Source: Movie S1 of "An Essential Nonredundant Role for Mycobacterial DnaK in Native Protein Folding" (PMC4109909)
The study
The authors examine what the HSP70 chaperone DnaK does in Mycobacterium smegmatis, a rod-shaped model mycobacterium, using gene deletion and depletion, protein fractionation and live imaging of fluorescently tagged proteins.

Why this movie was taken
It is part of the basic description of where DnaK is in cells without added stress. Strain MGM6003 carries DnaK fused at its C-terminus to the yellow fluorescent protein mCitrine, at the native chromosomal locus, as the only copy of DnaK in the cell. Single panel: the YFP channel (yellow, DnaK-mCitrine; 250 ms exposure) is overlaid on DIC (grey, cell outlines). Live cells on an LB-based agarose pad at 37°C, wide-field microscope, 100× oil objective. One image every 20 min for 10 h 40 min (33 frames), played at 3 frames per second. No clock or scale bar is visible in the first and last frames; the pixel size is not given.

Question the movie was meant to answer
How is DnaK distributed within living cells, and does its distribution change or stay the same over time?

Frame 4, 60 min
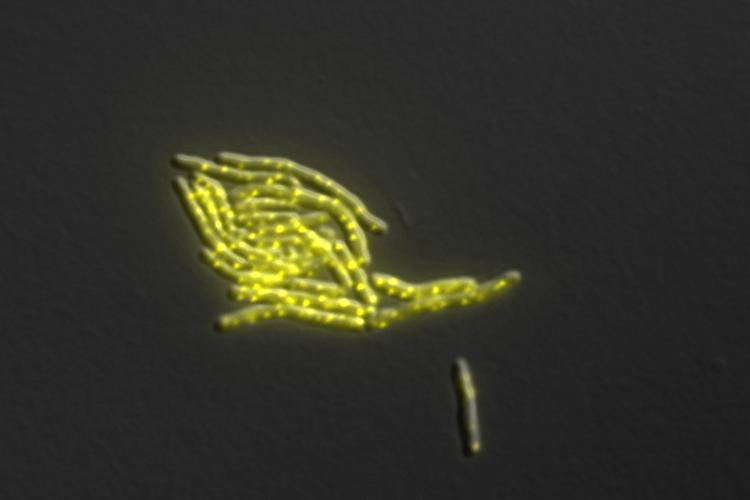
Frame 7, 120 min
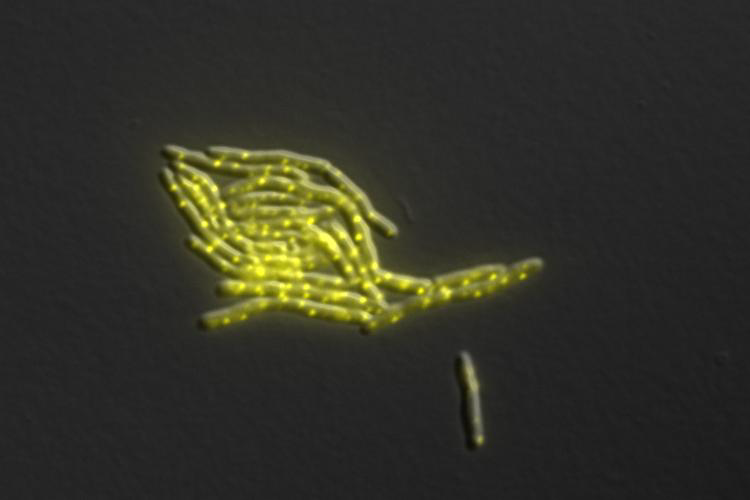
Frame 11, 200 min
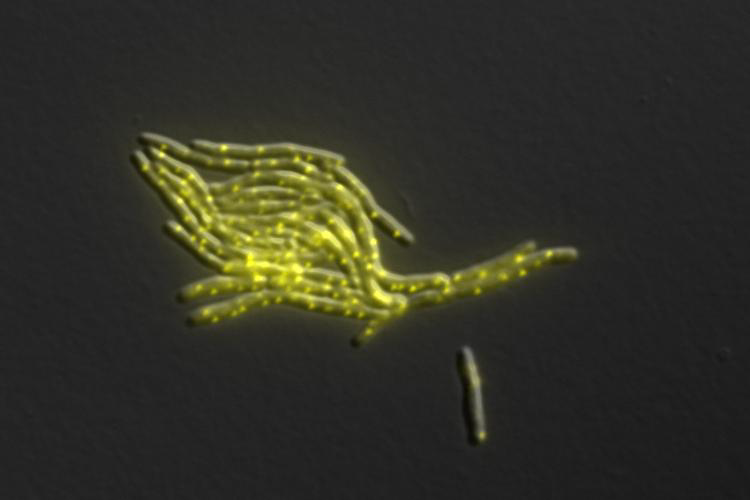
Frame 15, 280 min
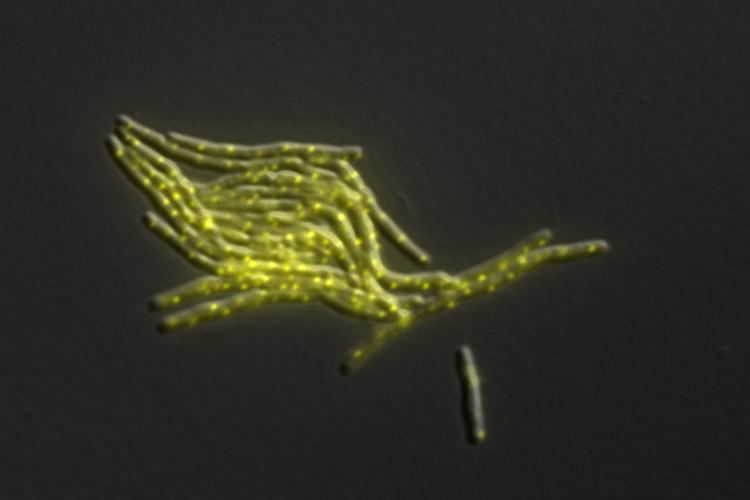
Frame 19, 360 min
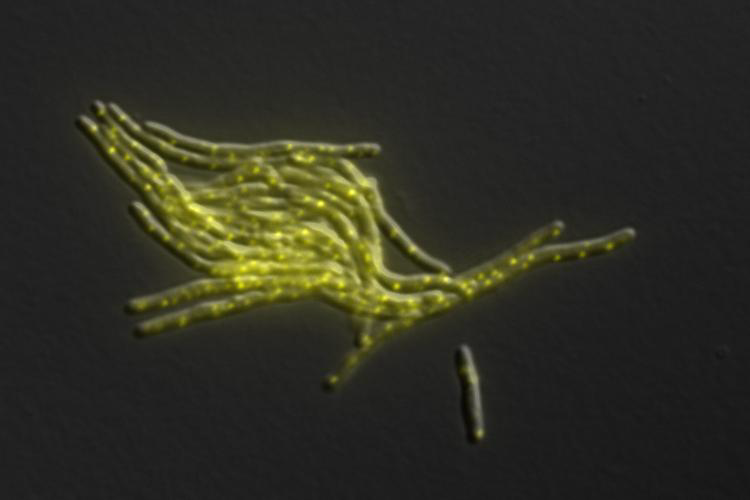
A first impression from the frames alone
Long-lived DnaK foci seem to follow two reference frames: some travel with a tip, one stays with the cell body. One focus stays close behind the advancing tip from 60 to 180 min. Another keeps a nearly constant distance from a daughter's outer tip from 160 to 280 min. A third holds its place on the pad from about 300 to 420 min while the cell ends move. Mycobacteria are known to insert wall near the poles. A focus at constant distance behind a growing tip must therefore move over older wall, as if coupled to the polar machinery or an advancing cytoplasmic structure. The alternative is that the tip is not the growing one and the whole cell body is pushed outward with its focus. Either reading says more than 'long-lived' versus 'mobile': persistent assemblies may be tethered to different things, such as pole, septum or nucleoid edge. The tethering is inference.

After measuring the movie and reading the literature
Some chaperone spots follow tips; others stay put
At two growing tips of one mycobacterial colony the nearest chaperone spot stayed roughly 1.7 micrometres behind the tip for five to six hours while one spot mid-rod stayed still for over an hour, but whether these are the same spots throughout and what holds them is untested.

What cannot be tested comes first. These movies carry no wall label, no nucleoid or pole marker, and one frame per 20 min, so neither the identity of a focus over hours nor its attachment can be settled.

Mycobacteria lengthen at their ends, so a spot inside can travel with an end or stay with the older middle. After registration on a non-growing neighbour, both are seen. At 2 of 2 tips measured, in one colony, the focus taken as nearest stays on average 26-27 px behind the tip (about 1.7 um if the sister movies' scale applies), for 320 and 360 min. The gap changes less from frame to frame than in shuffled order (p = 0.0007 and below 1/20000). One focus, where a notch later appears, holds within 1 px from 300 to 380 min and is visible to 420 min.

Several measurements go against a tidy version. In the reader's 160-280 min window the focus moves at two thirds of tip speed. Links were chosen by hand and a few nearer, mostly weaker peaks were skipped. Correlation by zone gives the expected shifts, yet only 1 of 3 zones passes its shuffled limit and the tip zone does not. The notch-site focus is missing in frames 9 and 13. If the reader meant the lower-right tip at 60-180 min, that piece is not confirmed.

Pushing of the whole rod is unlikely: a shape trough in the upper rod stays at 248-251 px while the tip moves 56 px, and such troughs are published as immobile marks. But the reader's stronger step, that the focus must slide over old wall, does not follow, because the wall between trough and tip was lengthening somewhere unmarked.

Movie S3, one cell, has independently labelled aggregates. Two stay about 18 and 33-37 px behind a tip for four frames, one follows the other tip and then falls behind, and a central one recedes from both tips at similar rates. The marker closest to a tip is weaker evidence, because the cell end was drawn from the same fluorescence. If artificial aggregates do this, a specific DnaK tether is not needed. Loose confinement, perhaps by the nucleoid as for DnaK complexes in E. coli, is my preferred reading at about 0.6; it is inferred. New foci forming at a slowly shifting site remains a serious rival (0.4, overlapping), given the authors' statement that foci change within minutes. S2 loses its foci and cannot test this.

The opened figures count foci or show stills; Fig 7C shows an aggregate near a moving end. What is left is a small measured addition to known behaviour.

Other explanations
A. Different foci successively filling a place behind the tip. For: the paper says foci change within minutes; 20 min frames; ambiguous links; shuffled frames still give 0.22-0.38 correlation in the tip zone. Against: steps smaller than shuffled at 2 of 2 tips, though a slowly shifting site would give the same; S3 aggregates persist. About 0.4, and it overlaps with the best explanation (same place, different identity), so these do not sum to 1.
B. Whole cell body pushed outward. Against: trough still over 11 frames while the tip moves 56 px, notch focus still (one rod). About 0.05.
C. Specific tether to pole or septum machinery. For: positions near tip and future notch. Against: loose, lagging gap; artificial aggregates do the same in one S3 cell. About 0.15; needs Wag31 co-imaging, not available.
D. Stage drift or mislinking. For: large early jumps, hand links. Against: lone-cell registration, second tip, S3. About 0.1.
E. Notch focus as a divisome-linked assembly: 1 case, intermittent before frame 16; cannot be decided.

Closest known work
Nearest: PMC4109909, the source (opened, passages): same strain and movie, mobile peripheral foci versus immobile aggregates, and Fig 7C shows an aggregate riding near a moving end. Left as new: the measured gap to two growing tips beside a still mid-rod focus in unstressed cells.
PMC5966378 (opened, passages): E. coli DnaK-substrate complexes confined to the pole by nucleoid exclusion; same chaperone, possible mechanism; different organism, growth mode and substrate.
PMC6978421 (opened, passages): mycobacterial surface troughs and scars are immobile and poles elongate away from them; no cytoplasmic foci.
PMC6007833 (opened, passages): M. smegmatis ParB foci reach sub-polar positions, with some movement not explained by growth; different object.
PMC10714820 (opened, passages): ParA-PapM-DivIVA link; no focus-to-tip distance found there.
PMC3636022, PMC4123723, PMC10536567 (abstracts only, a check, not opened): aggregate placement by nucleoid occlusion or crowding in E. coli and B. subtilis.

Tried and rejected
Whole-rod pushing: rejected by the still trough and notch focus in one rod. Stage drift: removed by registration; frames 1-3 excluded. Zone cross-correlation as proof: 2 of 3 zones fail the shuffled limit. S3 lower-right aggregate closing from 38 to 17 px as proof of sliding: rejected, since two aggregates at about 33 and 18 px merge or swap near frames 12-13. S3 end focus as proof: weakened, the end was drawn from the same channel. S4 tips viewed, not tracked. An unsupported paper id in my first draft was removed.

